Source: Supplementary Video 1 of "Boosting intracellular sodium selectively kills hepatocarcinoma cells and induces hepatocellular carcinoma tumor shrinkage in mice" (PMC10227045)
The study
The authors measure sodium in mouse and human liver cancer cells, healthy mouse hepatocytes and mouse tumours, and test what Monensin, an ionophore that can carry Na+ across membranes, does to sodium levels, energy and viability.

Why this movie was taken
It is the control for the live-imaging series, to be compared with films of cells given 10 µM Monensin and of cells in Na+-free medium. It shows mouse Hepa1c1c7 (C1C7) hepatoma cells in DMEM with normal Na+, without Monensin. Green is ION NaTRIUM Green-AM, a dye for intracellular Na+. Violet is TO-PRO-3, which cannot enter intact cells and marks nuclei of dead cells. Grey is brightfield. Single panel, widefield microscope, 20x objective, 37 °C and 5% CO2. The file has 7 frames; the methods give one image every 30 min in runs of up to 20 h, but no clock is printed and the span of this file is not stated. Scale bar 50 µm.

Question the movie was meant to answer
How do the sodium signal, the dead-cell signal and the look of the cells behave over time without the drug?

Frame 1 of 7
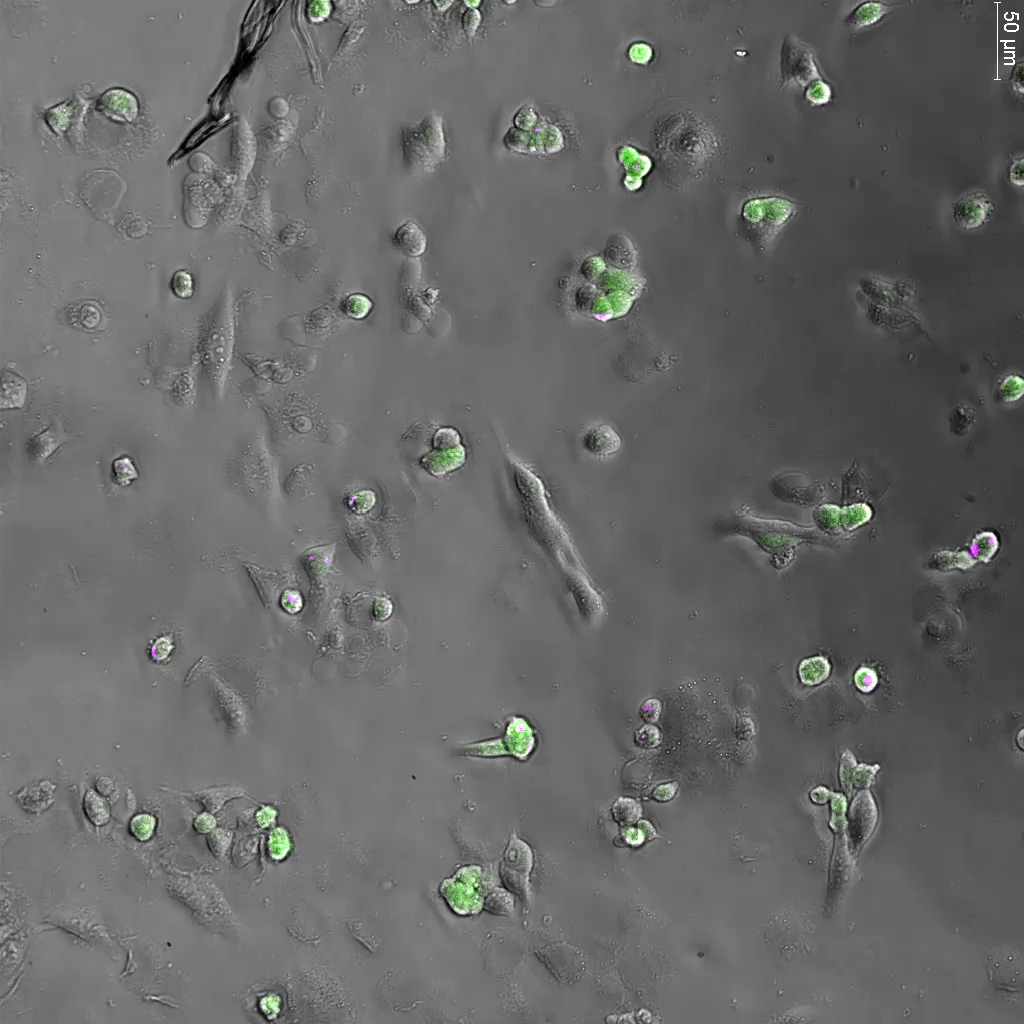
Hepa1c1c7 hepatoma cells normally hold cytosolic Na+ far below that of the medium: Na+ leaks in through channels and coupled transporters, and the Na+/K+-ATPase spends ATP pumping it out. That gradient powers nutrient uptake, pH control and volume regulation. Monensin, absent here, would be expected to let Na+ in by exchanging it for H+, so this film sets the baseline for that challenge. ION NaTRIUM Green-AM enters cells, is trapped after esterases cleave it, and brightens with Na+; TO-PRO-3 reaches nucleic acid only once the plasma membrane fails.

The culture starts sparse and mixed. Many cells are attached, flat or spindle-shaped, some with visible nuclei and nucleoli, and their Na+ dye signal is faint or undetectable, consistent with low resting Na+. Rounded cells, single or in small clusters, carry most of the signal. They may hold more Na+, but a rounded cell also stacks more dye into the widefield light path, and loading may differ, so brightness alone does not settle it. A minority, mostly small and rounded, show TO-PRO-3, often as compact spots, so some death precedes any drug. Most bright cells lack it, so a strong Na+ dye signal does not by itself mean a ruptured membrane. Rounding could reflect poor attachment, mitosis or early injury.

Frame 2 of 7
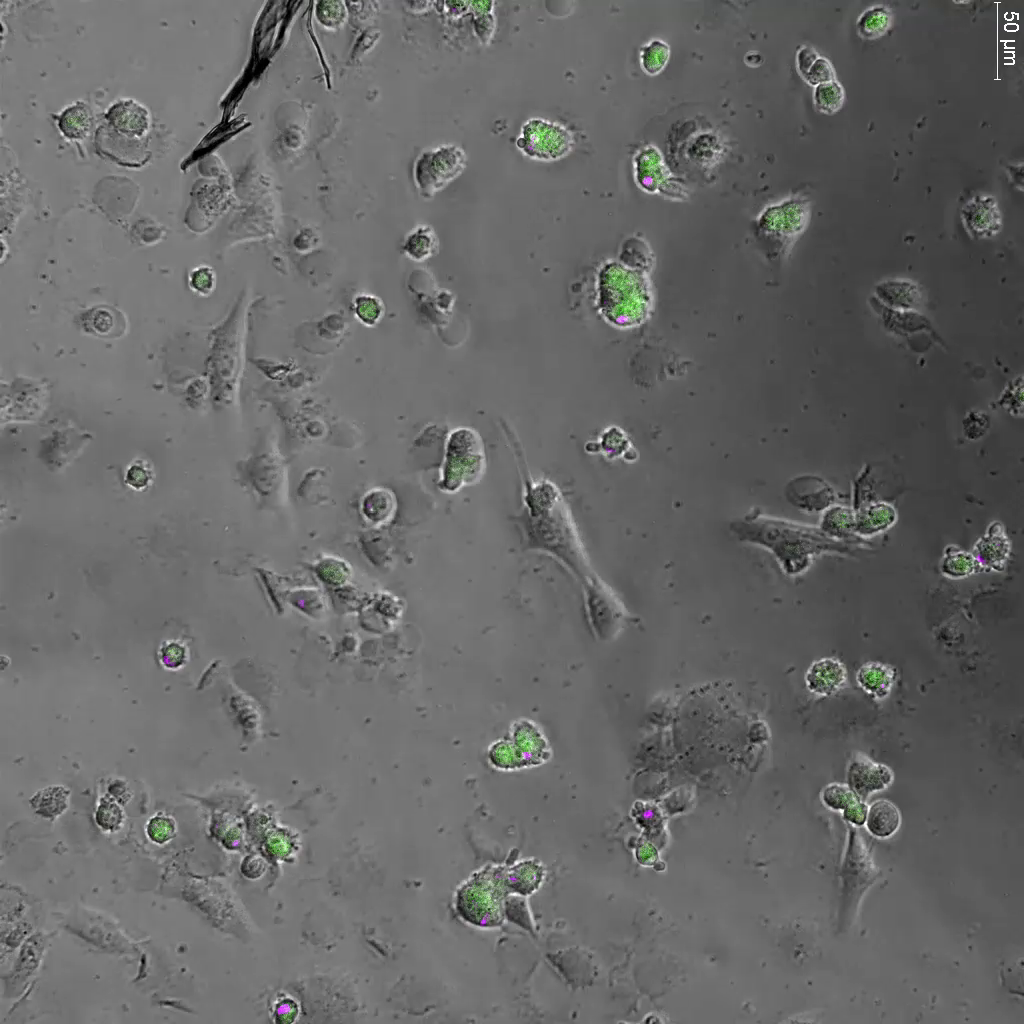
Without Monensin, the hepatoma cells are still settling, and this is where the death dye rises: TO-PRO-3 patches grow by about 40% in total area, with new ones on two rounded cells. Most patches are only a few micrometres across, smaller than a nucleus, so they need not be whole dead nuclei. A smooth, rounded cell near the central spindles pushes out lobes and gains such a spot. Apoptotic blebbing with membrane failure would fit; so would the reversible, myosin-driven blebbing that freshly plated cells show in other work on stem cells (PMC6414319), with debris stuck to the surface. Two frames cannot decide.

Beside the lower-right spindle, an elongated, nearly dye-free cell rounds into a smooth sphere about 23 µm wide. This looks like mitotic rounding, though loss of adhesion is possible and no chromosomes are visible.

The long spindle-shaped cells near the centre stay anchored and broaden, still with almost no Na+ dye signal. The tailed cell has lost its process and sits in a rounded pair with TO-PRO-3, while the large cluster has compacted. Summed Na+ dye signal falls by about a fifth, although a few cells brighten. Lower Na+, dye leakage, bleaching or the focus change could each explain the fall, so it cannot be read as pump recovery.

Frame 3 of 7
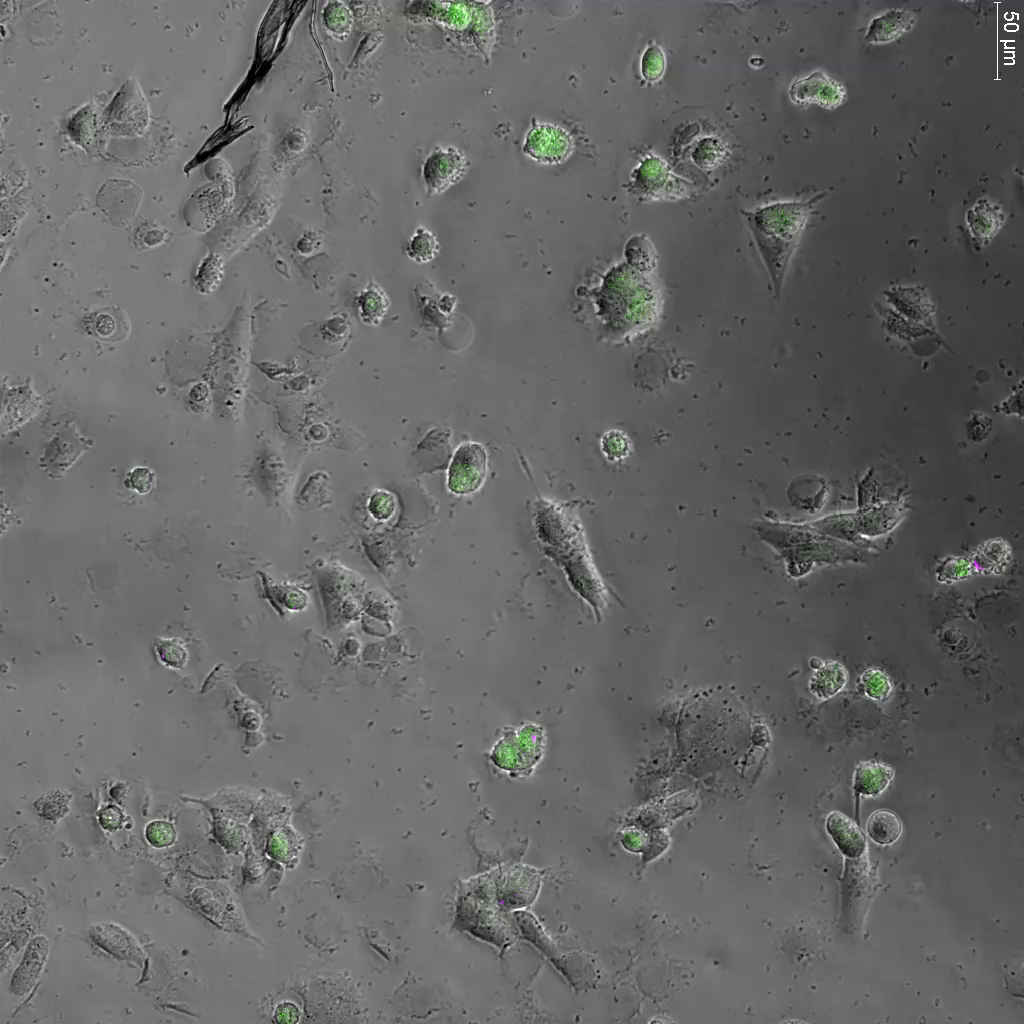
Many of the rounded hepatoma cells now attach and spread, so much of the early rounding was incomplete adhesion, probably after plating, rather than injury. The pair resting on the spindle-shaped cell has flattened into elongated cells, a half-spread neighbour has become a sharp triangle, and the large clusters are loosening outward with ragged, protruding edges. This probably reflects integrin adhesion and actin-driven protrusion, which need working energy metabolism.

Na+ dye signal falls most clearly in these spreading cells, by more than half in the triangular cell and the large cluster, while several still-round ones stay bright or brighten. Thinning alone would put less dye in the light path. A real Na+ fall as pumping restores the gradient is possible, but dye loss or bleaching is too.

TO-PRO-3 area drops by more than 80%, including on cells that are now spreading. Dead cells do not revive, so those small spots were probably debris or fragments stuck to living cells, or have left focus. The lobed cell below the large cluster has pulled its blebs back, become round and lost its spot, so its blebbing was reversible and apoptosis is unlikely. Its Na+ dye signal is about three times stronger than before, which could be a brief Na+ load, but better focus on a compact cell could also raise it.

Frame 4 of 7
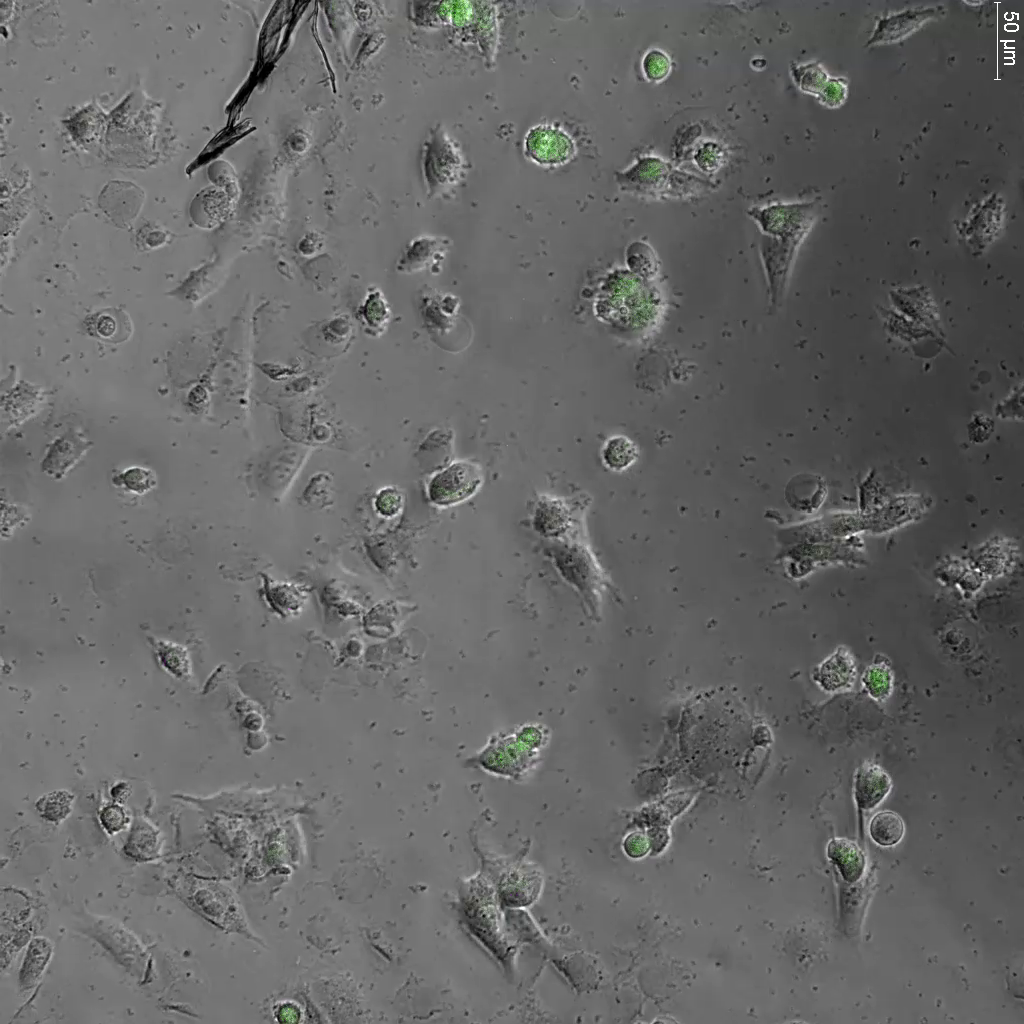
The hepatoma cells keep attaching and spreading under control conditions, and the Na+ dye signal falls further in most of them, by almost 40% in sum. Two knobbly round cells near the large cluster have become pointed and elongated, and a round cell beside the flat group near the lower edge has flattened, losing its signal. The central elongated cell has withdrawn its thin process and broadened, so adhesion is being remodelled, probably by actin protrusion and actomyosin retraction.

The small cell below the cluster, which had blebbed and then brightened, loses about four-fifths of its signal while staying round and only a little wider, so thinning is unlikely to explain every loss. A rounded cell above the cluster remains bright, which argues against uniform bleaching as the only cause. Cells may differ in dye export or in how far pumping has lowered Na+; a single-intensity dye cannot separate these.

TO-PRO-3 has nearly disappeared. The pair that carried a spot has lost it and roughened outward, supporting attached debris rather than death. Clear round inclusions in the cluster may be vacuoles or engulfed material.

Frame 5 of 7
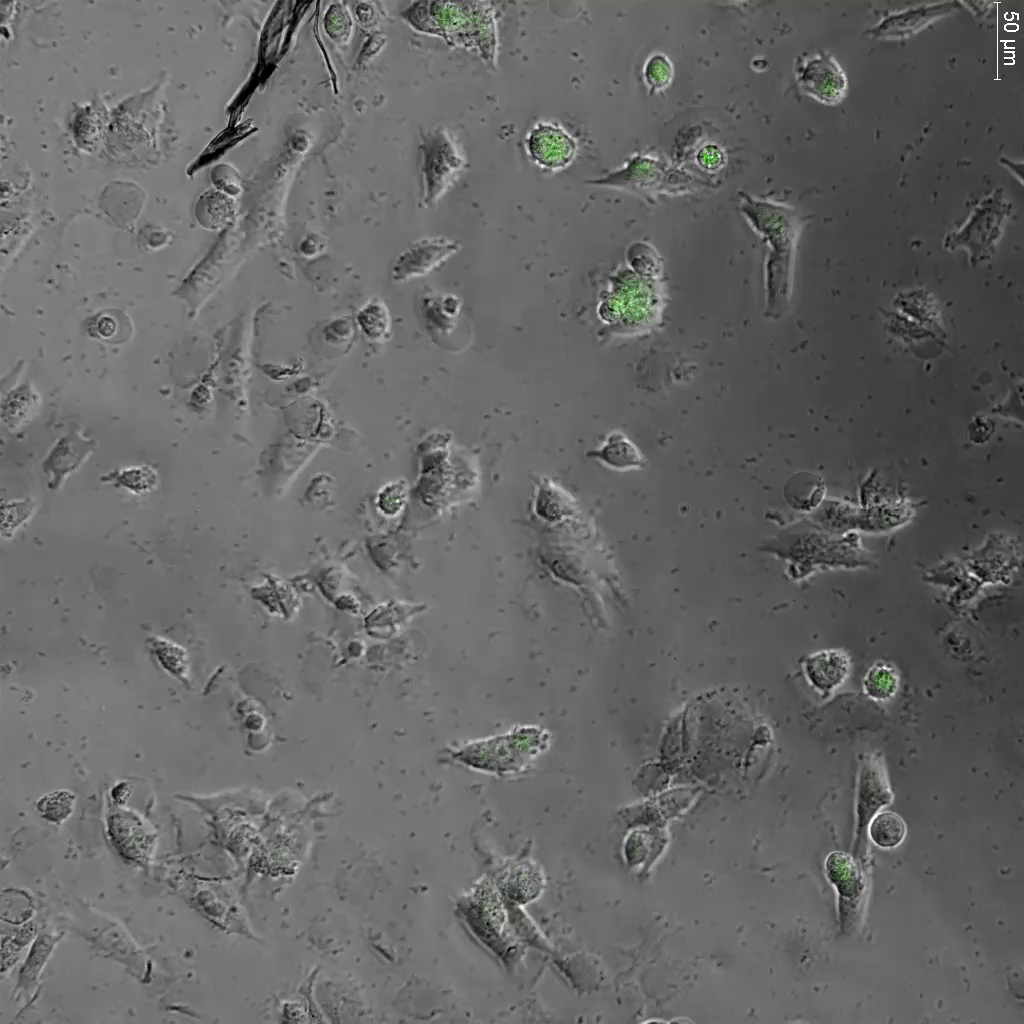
The hepatoma cells continue to attach and polarise without Monensin, and the order of events is informative in one of them. The small cell below the cluster, which blebbed, brightened and then dimmed while round, has put out two pointed processes and has no detectable Na+ dye signal. A cell that had blebbed with a TO-PRO-3 spot is therefore attaching. Most of its dye signal went before visible spreading, so falling Na+ or dye export may have contributed alongside thinning. Elsewhere the two coincide: an oval cell left of centre flattens into a broad, ruffled sheet and loses its signal. The bright round cell beside the lower-right group becomes oval and loses nearly all of its signal without clearly flattening.

Two structures go against the general decline. Signal roughly doubles in the large cluster and rises about fourfold in a small round cell above it, which also becomes more compact. Uniform bleaching or dye loss would not produce that. Na+ entry is possible, for instance in a cell failing to attach, but compaction or focus could raise the signal without more Na+. The smooth sphere beside the lower-right spindle remains dark, so roundness alone does not produce brightness.

No clear TO-PRO-3 appears, giving no sign of new membrane failure.

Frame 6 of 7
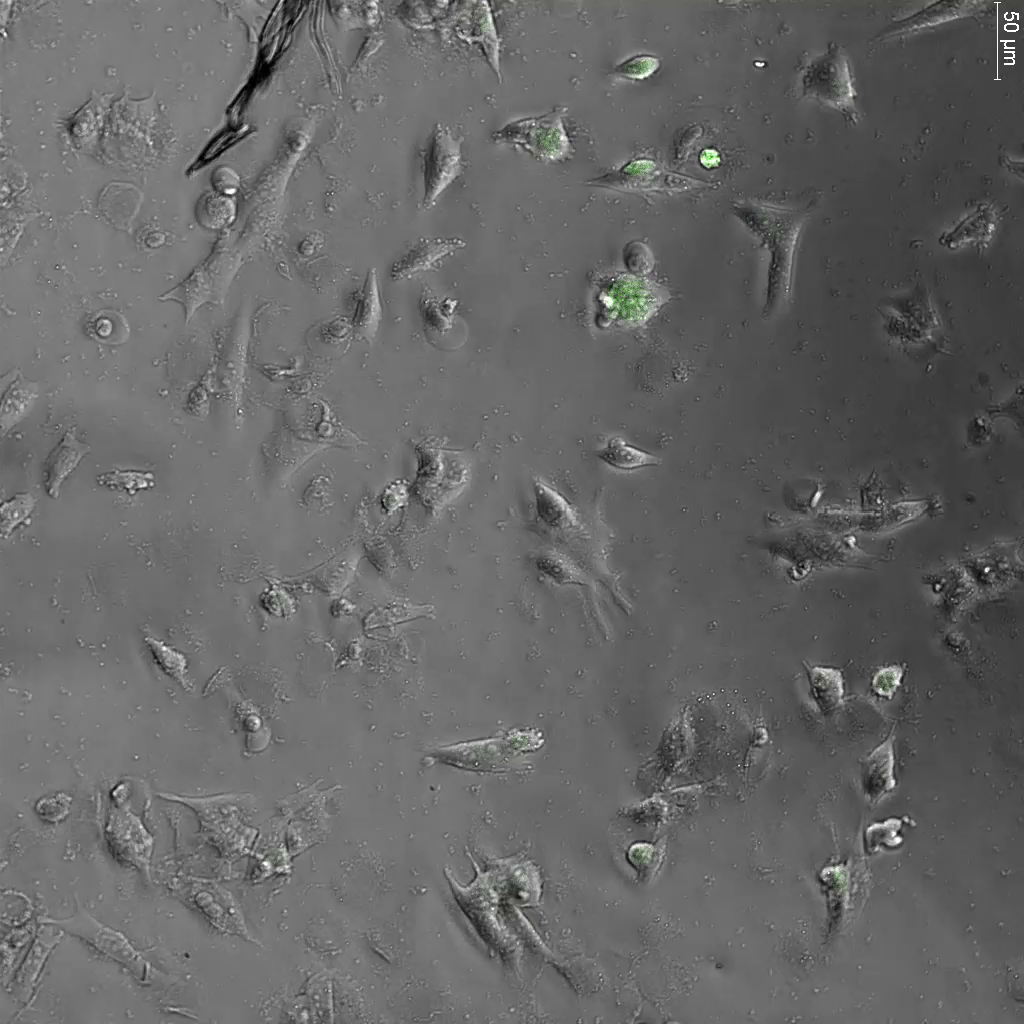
Most of the hepatoma cells go on attaching and polarising without the drug, and summed Na+ dye signal falls by almost half. The focal plane has shifted, so part of that drop may be optical. The size of the loss differs between cells. Above the cluster, a small round cell stretches into a spindle and loses about 40% of its signal, whereas a larger one that flattens into a pointed, angular shape loses about three-quarters, though both remain visible. A neighbour that flattens similarly loses nearly all, as does the T-shaped cell, which was already spread.

The large cluster and the compact round cell above it lose only about a tenth, and the round cell beside the lower-right group regains some signal as it sits up on a flat neighbour, so its earlier loss was not permanent. Cell shape and depth clearly matter, but Na+ content, dye retention and esterase loading probably differ between cells too.

Beside the lower-right spindle, the smooth, dark sphere becomes strongly lobed, and the elongated cell above it contracts, leaving only a faint strand toward the spindle. For a sphere formed by rounding of an attached cell, cortical contraction during mitotic exit could make such lobes; early apoptosis or detachment could as well. The lobed cell shows no TO-PRO-3, so its membrane probably still excludes the dye, and no Na+ dye rise accompanies the change.

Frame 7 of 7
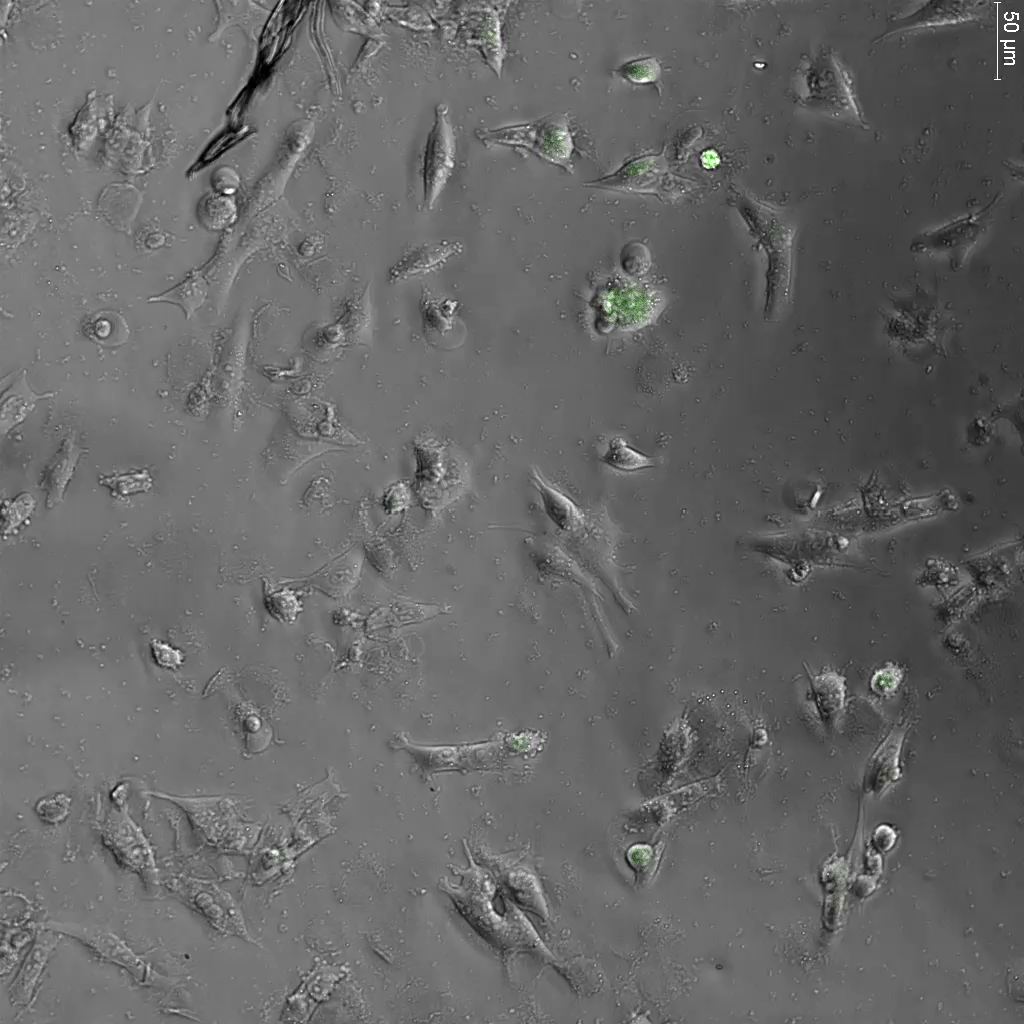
The control hepatoma cells end the film still remodelling and mostly low in Na+ dye signal, with no field-wide Na+ rise or wave of death. The T-shaped cell draws in an arm, a ragged cell near the right edge becomes a spindle, and a spindle left of centre shortens and rounds up: adhesion is still turning over. Beside the lower-right spindle, the strand joining it to the elongated cell above is now sharper and broader at its base. It was already faintly present, so it may be a surviving link coming into focus rather than a new process.

The lobed cell has resolved into two smooth, rounded bodies, the upper about 16 µm wide, joined by smaller segments and without clear TO-PRO-3. Two daughters from the 23 µm sphere would be near this size, so division with blebbing is plausible; apoptotic fragmentation with membranes still sealed remains possible, and without visible chromosomes neither can be assigned.

Above the cluster, the two cells that spread while bright dim further, whereas the cluster and the small compact round cell keep strong signal and together hold about 60% of what remains. Lasting differences in Na+, dye retention or thickness could explain this. Because signal falls so far without any drug, a Monensin effect has to be judged against a falling baseline and beyond this cell-to-cell variation, with TO-PRO-3 as a separate readout.

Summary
Hepa1c1c7 cells hold cytosolic Na+ low by using the ATP-driven Na+/K+-ATPase to offset constant leak, while adhesion and the actin cytoskeleton set their shape. In frame 1, flat cells show little Na+ dye signal, rounded cells and clusters carry most of it, and a minority show TO-PRO-3 spots. TO-PRO-3 peaks in frame 2, falls by more than 80% in frame 3 and is undetectable from frame 5. From frame 3 most rounded cells attach and spread, probably recovering from plating or handling, and then polarise into spindles and angular shapes. Summed Na+ dye signal falls in every interval, to about 13% of its starting value. The decline is not uniform: in frame 5 signal doubles in the large cluster and rises about fourfold in one small round cell, and these two hold most of what remains in frame 7. Falling Na+, dye export, bleaching, thinning and focus could all contribute to the dimming. Frames taken 30 min apart would span 3 h, but no clock confirms that interval, and the file may sample a longer run.

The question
The movie answers partly. Without Monensin, the cells show no shared Na+ dye rise, only a steady field-wide decline with a few exceptions. No wave of membrane failure appears after the small TO-PRO-3 peak in frame 2, although detached dead cells could have left the view. Cells become flatter and more polarised (frames 3–7), which argues against general toxicity from the imaging. The companion films sharpen this, with the caution that equal display settings are not stated. The Monensin film starts with a Na+ dye area more than four times larger and then also falls by about 90%, so dimming over time is not specific to the control; its TO-PRO-3 area instead rises more than twentyfold by frame 3. In the Na+-free control, rounded cells are mostly dark from the start, which suggests that rounding alone does not make the signal. Absolute Na+ remains unknown, because a single-intensity dye mixes Na+ with loading, retention, thickness and focus.

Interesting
First, one small cell below the cluster blebs and carries a TO-PRO-3 spot in frame 2, then loses both and brightens about threefold in Na+ dye in frame 3, dims while still round in frame 4, and extends processes in frame 5. Reversible blebbing with a brief Na+ load, cleared as adhesion begins, could explain it; so could attached debris plus focus and dye loss. Confidence is high for the order, low for the cause. Ratiometric or lifetime Na+ imaging, with and without ouabain, would test it.

Second, a small round cell above the cluster brightens about fourfold in frame 5, becomes compact and stays bright to frame 7 without clear TO-PRO-3. It may be a Na+-loaded cell failing to attach, or the dye may simply be concentrated or better focused. Confidence is high for the rise, low for the cause. A volume marker and a caspase-3 reporter would separate these.

Third, an elongated cell beside the lower-right spindle rounds into a smooth, dark sphere in frame 2, stays so to frame 5, becomes lobed in frame 6 and forms two joined rounded bodies in frame 7, without clear TO-PRO-3 or a Na+ dye rise. Division with blebbing or apoptotic fragmentation could explain it. Confidence is low. A live chromatin label, a caspase-3 reporter and faster imaging would distinguish them.

